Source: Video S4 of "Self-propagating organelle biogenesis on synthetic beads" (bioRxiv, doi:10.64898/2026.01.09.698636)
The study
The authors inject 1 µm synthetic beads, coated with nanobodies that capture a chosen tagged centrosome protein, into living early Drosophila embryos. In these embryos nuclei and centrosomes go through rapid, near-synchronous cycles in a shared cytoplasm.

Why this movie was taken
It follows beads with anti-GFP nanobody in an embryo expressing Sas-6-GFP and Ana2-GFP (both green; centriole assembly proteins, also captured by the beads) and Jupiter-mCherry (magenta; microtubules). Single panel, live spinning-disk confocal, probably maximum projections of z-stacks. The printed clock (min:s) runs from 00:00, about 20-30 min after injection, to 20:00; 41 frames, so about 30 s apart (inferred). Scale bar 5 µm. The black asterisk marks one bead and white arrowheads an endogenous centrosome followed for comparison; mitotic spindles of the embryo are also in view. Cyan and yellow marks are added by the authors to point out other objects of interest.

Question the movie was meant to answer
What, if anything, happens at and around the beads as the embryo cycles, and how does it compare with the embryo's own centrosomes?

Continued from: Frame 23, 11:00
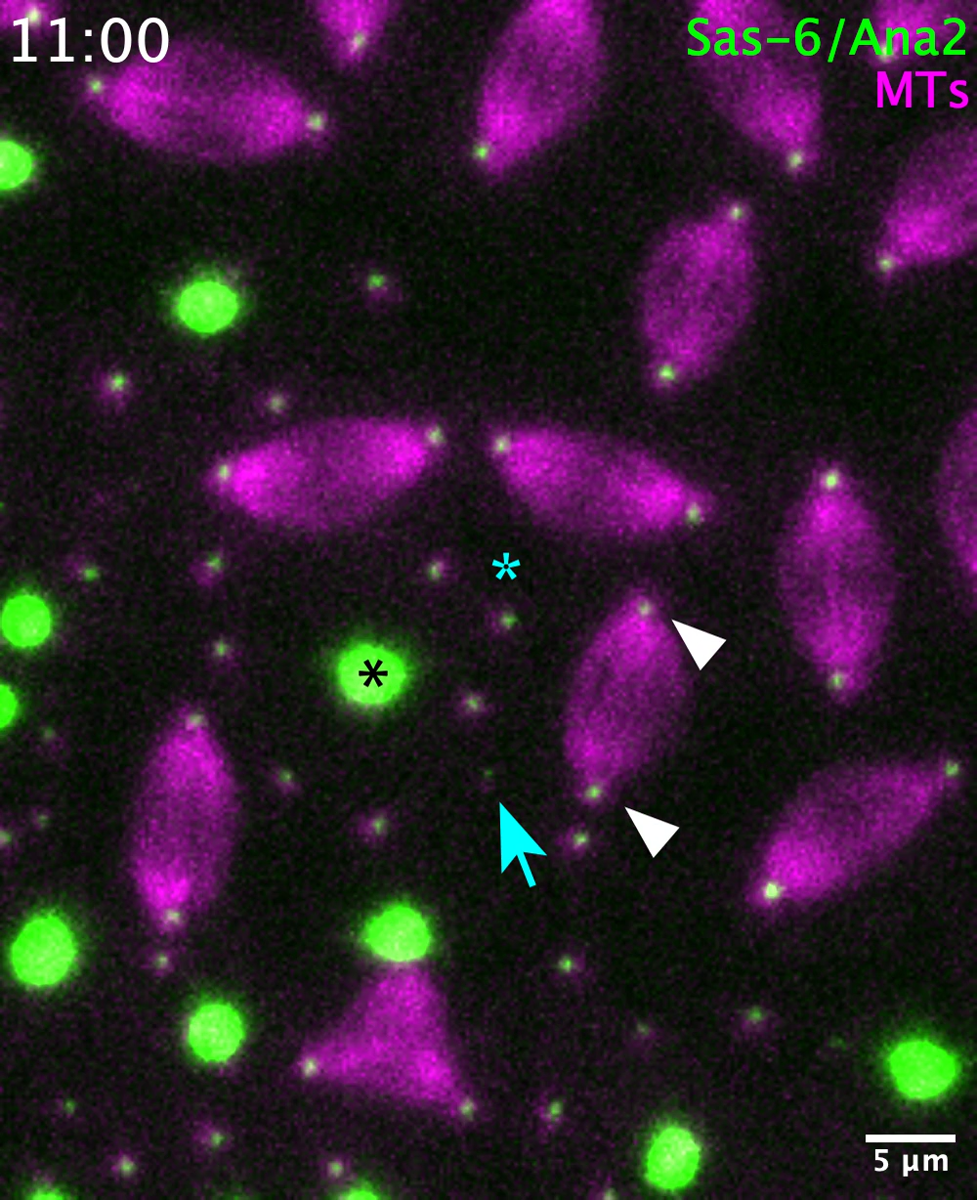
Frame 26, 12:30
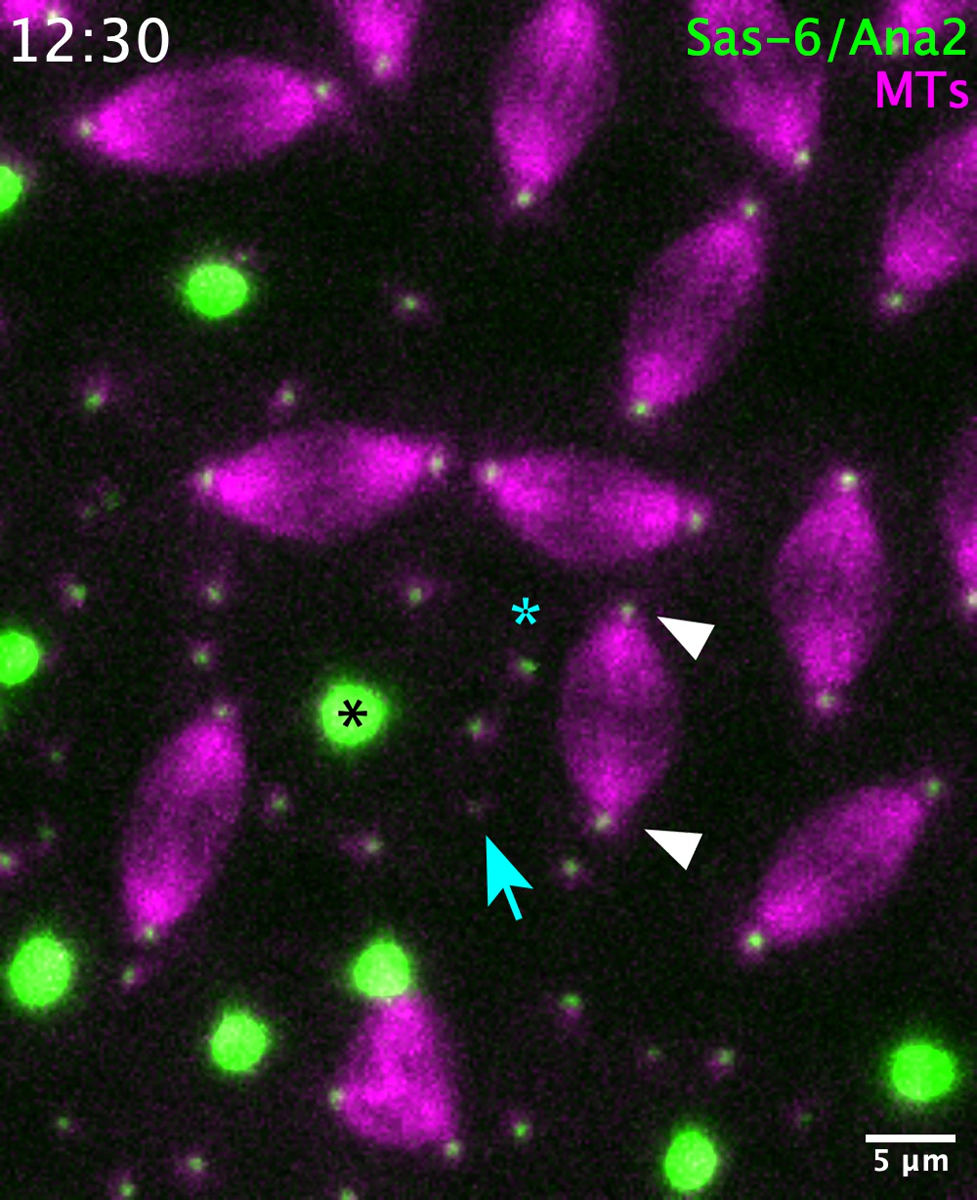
The embryo's spindles have reached a metaphase-like steady state. The left spindle grows from about 11 to 13 µm, then holds, and the shorter upper one goes from about 9.7 to 12.6 µm by 12:00. Microtubule growth and outward sliding are probably now balanced by depolymerisation and inward forces. Jupiter is dense toward the poles and sparser at the equator, at nearly the length the previous spindles held before anaphase.

The bead-associated spindle reorganises instead. Its two centrosomes move from 9 to about 7 µm apart by 12:00, then hold, while the bead stays about 8.5 µm from their midpoint. The triangle thus narrows toward a pseudo-bipolar form, with the bead opposing two partly clustered centrosomes. Motor-driven pole focusing could explain this, although tilt might contribute.

Free foci keep their Sas-6/Ana2 dots and at most faint Jupiter. One stays only about 2-2.5 µm beyond the left spindle's pole without gaining Jupiter or joining it, so proximity alone does not enable spindle integration.

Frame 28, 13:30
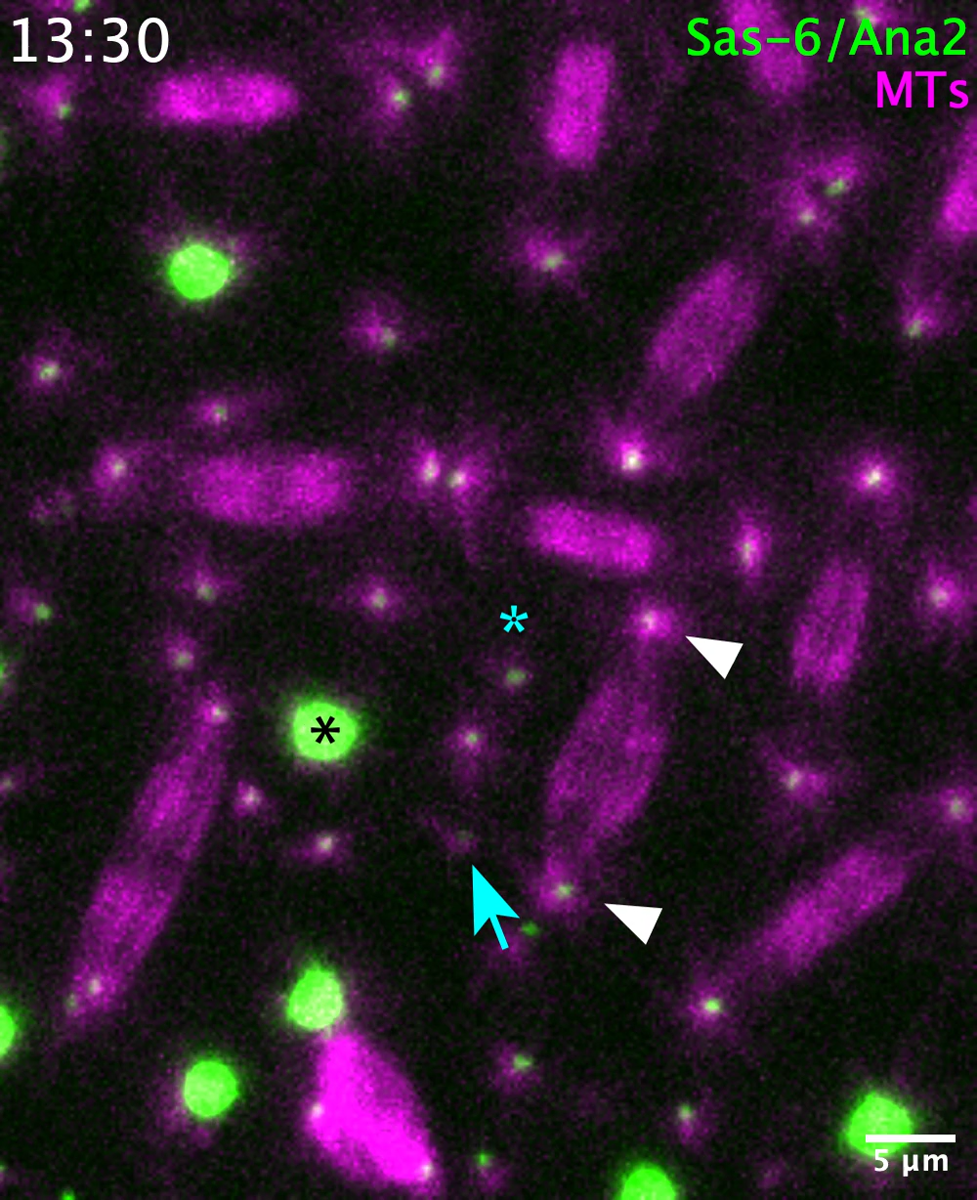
The embryo's spindles have left metaphase in a graded wave. The upper ones had already stretched by 13:00, while the arrowed one was still near 12 µm. By 13:30 most poles lie about 16-17.5 µm apart, and the most advanced spindles are reduced to compact central-spindle bars with separate astral centrosomes. The lower-left spindle lags, still continuous with its poles.

The bead-associated spindle does not follow. Its two centrosomes stay about 7 µm apart, the bead remains attached at the opposite end, and Jupiter becomes denser. Faulty kinetochore attachment may be sustaining a local checkpoint delay, though the wave could explain part of the lag.

Free foci regain Jupiter around their Sas-6/Ana2 dots, and some beads gain faint haloes, as the centrosomal asters expand. The foci therefore remained capable of organising microtubules; their metaphase weakness was at least partly reversible, perhaps because spindles were competing for microtubule components. The cyan-arrowed focus gains only a faint wisp, and the cyan-asterisked focus stays weak, so their capacity varies.

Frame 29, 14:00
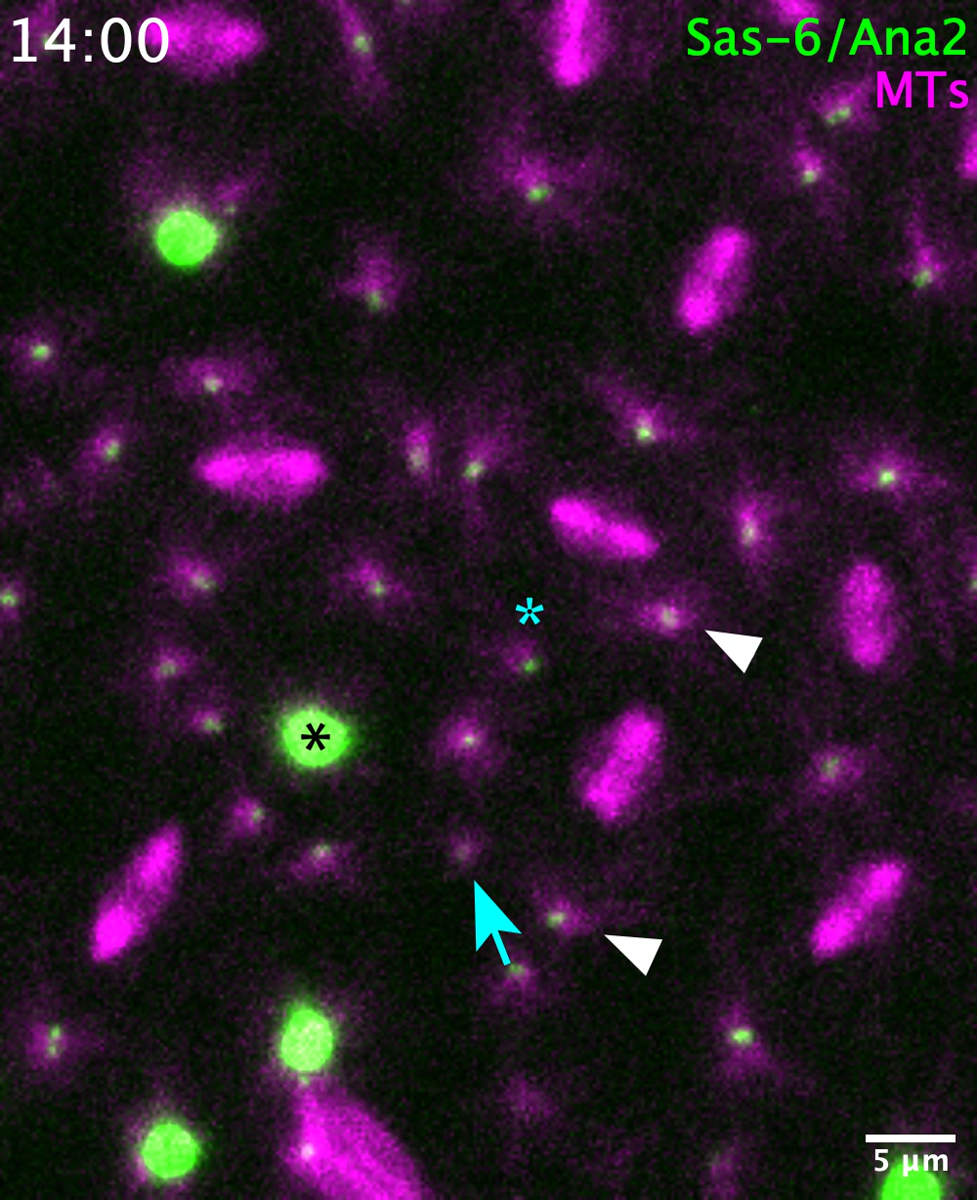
The embryo's bipolar spindles finish anaphase and enter telophase nearly together. The arrowed spindle's microtubules collapse from a roughly 12 µm body, still reaching toward its poles, to a bar of about 6.5 µm, while its centrosomes move from about 16 to 18 µm apart. The lower-left spindle catches up too. Falling Cdk1 activity probably removes pole-linked microtubules but spares the bundled midzone. Two close dots at a few centrosomes, including the lower-left one, suggest centriole separation is starting.

The bead-associated spindle stays broad and attached by a narrow neck, but its Jupiter density drops. It may be starting a delayed exit, though it runs partly out of view. A small Sas-6/Ana2 spot lies in the neck where the bead meets it, possibly a bead-derived organiser at that pole.

Free foci keep or widen their Jupiter haloes without splitting; even the cyan-arrowed one regains a compact, weak halo. The upper-left bead gains longer wisps, and the dotted focus that has sat at its edge since late interphase gains Jupiter too, so it responds to mitotic exit as free foci do.

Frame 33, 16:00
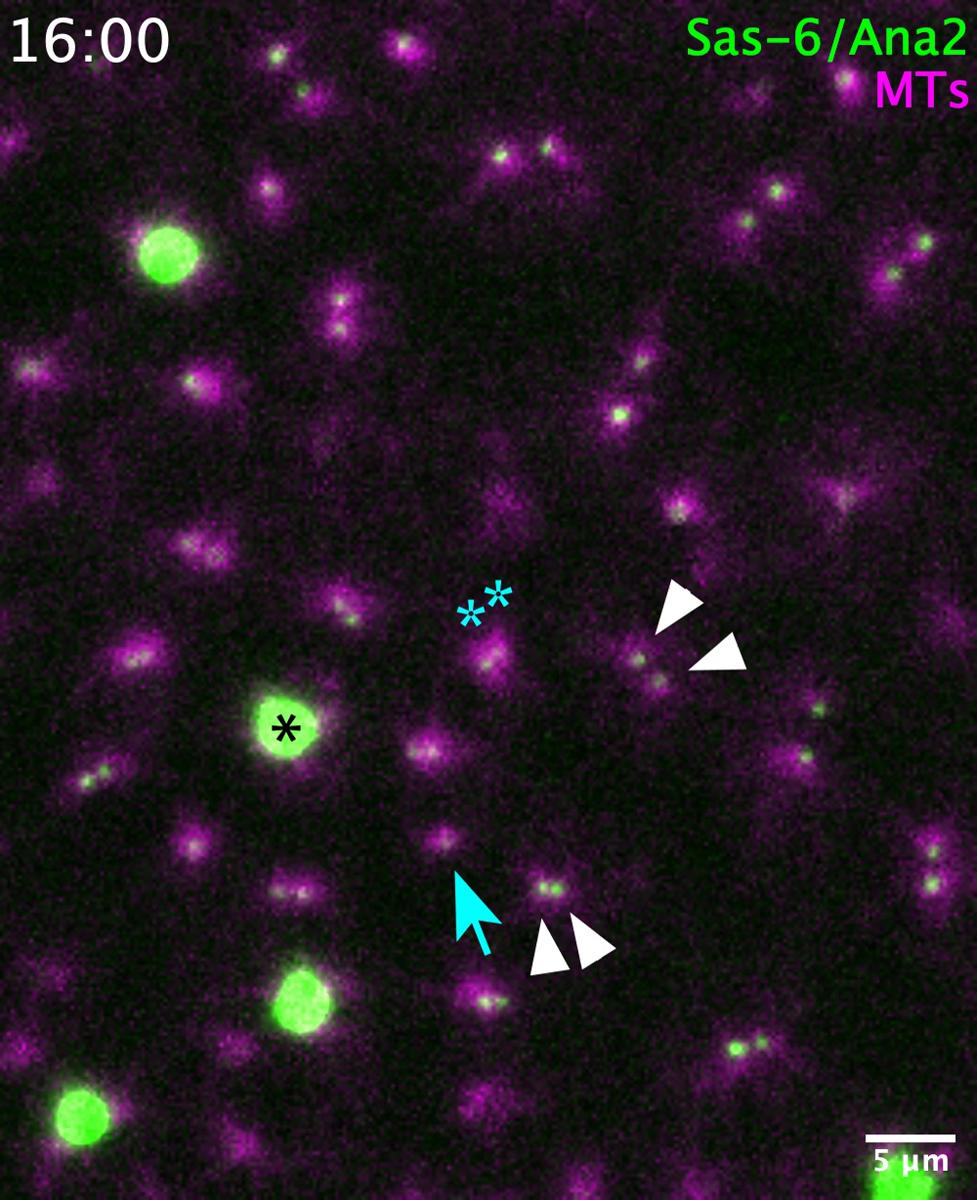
Bead-derived organisers now split like the embryo's own centrosomes as telophase ends, the strongest sign so far that they contain duplicating centrioles. The cyan-asterisked focus resolves into two close Sas-6/Ana2 dots by 15:30, and so does the focus to the right of the asterisked bead; the one below that bead has two dots about 1.2 µm apart by 16:00. They probably templated a daughter in the previous interphase and disengaged as Cdk1 fell. Fragmenting clumps would be unlikely to split in step with endogenous pairs; the arrowed centrosomes now show dots about 0.8 and 1.7 µm apart, and other pairs exceed 3 µm.

The cyan-arrowed focus keeps Jupiter around one weak dot, and the focus below left of the bead also looks single, so competence varies. So does the focus that waited at the upper-left bead's edge through mitosis: it detaches by 14:30 and moves from about 3 to nearly 7 µm away, still single. Having formed only late in interphase, it may have missed the chance to build a daughter.

Central spindles dissolve by 15:30. The lower bead has let go of its spindle by 14:30, when only a compact remnant shows at the field edge, so it trailed its neighbours by about half a minute.

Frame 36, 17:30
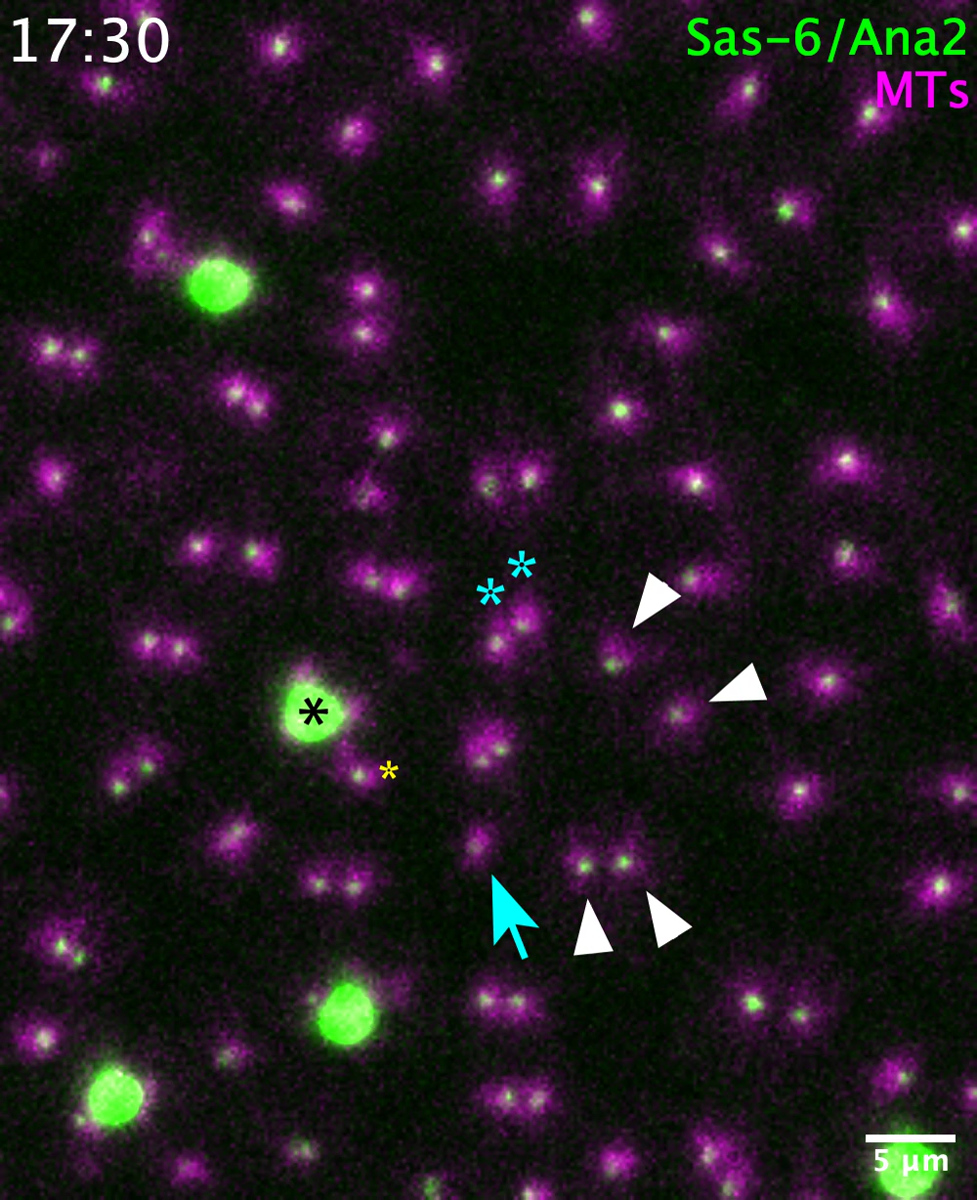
The beads are releasing a second generation of organisers as the embryo enters interphase. A Jupiter patch at the asterisked bead's edge at 16:30 (about 2.6 µm from its centre) gains a Sas-6/Ana2 dot by 17:00 and is detached at about 4.3 µm by 17:30, beside the yellow asterisk. Another focus moves from roughly 3 to 4.6 µm from the upper-left bead, and other beads carry edge foci. Release here comes about 3 min after telophase, a little later than the roughly 2 min of the first cycle. The retained coat therefore probably assembles organisers repeatedly, most often in early interphase.

First-generation organisers now separate like centrosomes. The cyan-asterisked dots reach about 2 µm apart, each with its own Jupiter focus, matching the lower arrowed pair (0.8 to 2.1 µm); the upper arrowed pair reaches 4.7 µm. Both products thus organise microtubules, which favours true duplication over fragmentation. The pair right of the bead lags at about 1.2 µm. The cyan-arrowed focus remains single, with Jupiter but a dot only about half as bright as other bead-derived ones, so too little Sas-6/Ana2 may be what keeps it from duplicating.

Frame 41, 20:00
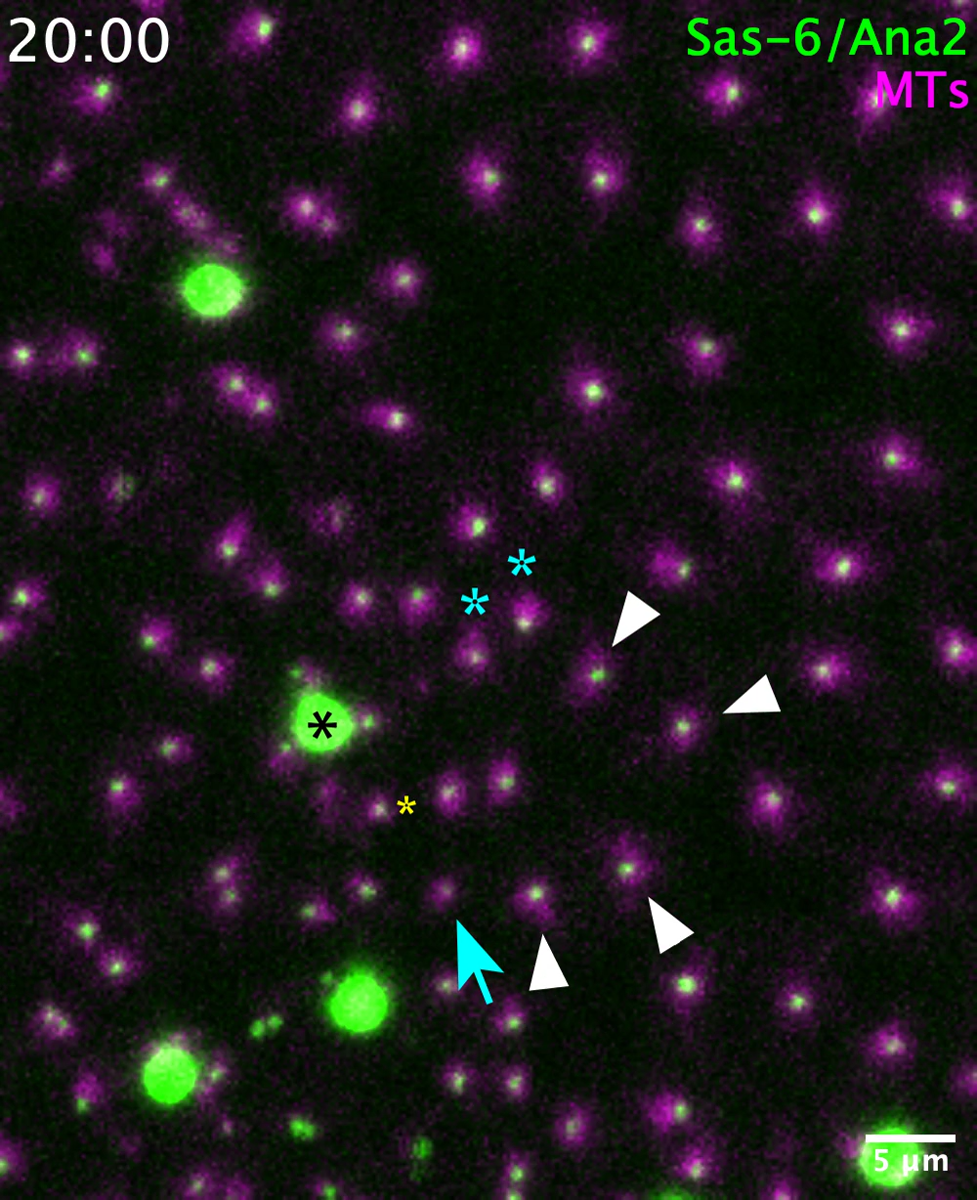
In this second interphase, the bead-derived organisers keep separating as pairs, as expected if each now contains two independent centrioles. The cyan-asterisked pair widens from about 2.0 to 3.6 µm and the pair right of the asterisked bead from 1.2 to about 3 µm. Every member keeps a Sas-6/Ana2 dot and its own Jupiter signal. The lower arrowed endogenous pair spreads further, from 2.1 to 5.3 µm, probably because linkage to a nucleus helps push centrosomes apart. A focus below left of the bead, probably the one I called single at 16:00, now has two dots, suggesting delayed disengagement. The cyan-arrowed focus stays weak and unsplit.

Second-generation release continues: the yellow-asterisked focus reaches about 5.7 µm from its bead, new dotted foci sit at the bead's edge, and several foci trail from the upper-left bead.

At least two organisers near the lower beads go a different way. Each still had Jupiter around its dot at 17:30; by 18:30 Sas-6/Ana2 has brightened by more than half while Jupiter is faint, and by 20:00 both look double-lobed. Large Sas-6/Ana2 particles made by overexpression do organise microtubules in fly embryos (PMC7328145), so excess protein alone is a poor explanation. They may have lost pericentriolar material, or bright particles may have moved into focus at the same places.

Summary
The embryo's shared Cdk1 oscillator drives nuclei, centrosomes and beads through nearly synchronous cycles. Spindles were in mitosis at 00:00, entered anaphase by 02:00 and reached telophase by 02:30-03:00. Centrosomes then resolved into paired Sas-6/Ana2 dots that separated, probably through centriole disengagement followed by motor-driven spreading.

Beads carrying dense Sas-6/Ana2 had no clear asters at 00:00. From anaphase (02:00-02:30) nearly all gained microtubule haloes, which condensed into patches by 04:00. From 04:30 they released small organisers, at least six from the asterisked bead by 06:30. The earliest left with dim dots that brightened during interphase. In the next mitosis (10:00-12:30) these free organisers kept their dots but lost most Jupiter, while centrosomes built spindles. They regained microtubules at anaphase (13:30), and several resolved into two dots by 15:30-16:00. Both dots organised microtubules and moved apart by 20:00. The asterisked bead released a second generation from 17:00-17:30. One focus that formed late in the first interphase waited at the upper-left bead until about 14:30. The simplest reading is that the coat repeatedly assembles centriole-like structures, mostly released after mitosis, which can later duplicate.

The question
The movie answers clearly that beads repeatedly give rise to mobile microtubule organisers, mostly released after mitosis and timed with centrosome separation (04:30-09:00 and 14:30-20:00). Their splitting into paired organisers also parallels the arrowed centrosomes (16:00-20:00). They differ in arising several per bead, being weak in mitosis and not visibly building spindles here; in interphase many look much like centrosomes.

It answers only partly whether they are true centrioles that duplicate. Sas-6/Ana2 dots and Jupiter show neither centriole structure nor daughter assembly. These frames include no control beads, but in the study's movie of beads carrying GFP-Plk4 no comparable haloes form, so an anti-GFP bead with a captured protein is not enough. Thirty-second sampling and crowding also leave some origins uncertain.

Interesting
1. Free organisers lose microtubules in mitosis, even about 2 µm from a spindle pole, and recover at anaphase. They may mature poorly or compete badly with spindles for components. The change is clear; its cause is uncertain. In another movie of the study a free organiser does form a third spindle pole, so the weakness is not absolute. Imaging Spd-2, Cnn and γ-tubulin, and testing organisers in embryos without nearby nuclei, would separate these.

2. One bead acted as a third spindle pole (10:00-14:00). Its two centrosomes closed to about 7 µm, and the spindle had let go of the bead and compacted by 14:30, about half a minute behind its neighbours. This suggests pole clustering and perhaps a brief checkpoint delay. Attachment is fairly sure; the delay is less so, because of the mitotic wave. Labelled kinetochores, Ncd inhibition and a *mad2* mutant would test both.

3. Organisers vary with their Sas-6/Ana2. The cyan-arrowed focus began as Jupiter without a dot, gained a faint one by about 08:00 and never split. Near the lower beads, at least two organisers brightened in Sas-6/Ana2 and lost Jupiter after 17:30. Core content may set the ability to duplicate, and a core may not be enough to hold microtubules; confidence is moderate for the first and low for the second, since focus could contribute. Correlative electron microscopy, and Asl, Sas-4 or Spd-2 labelling through the full depth, could distinguish them.

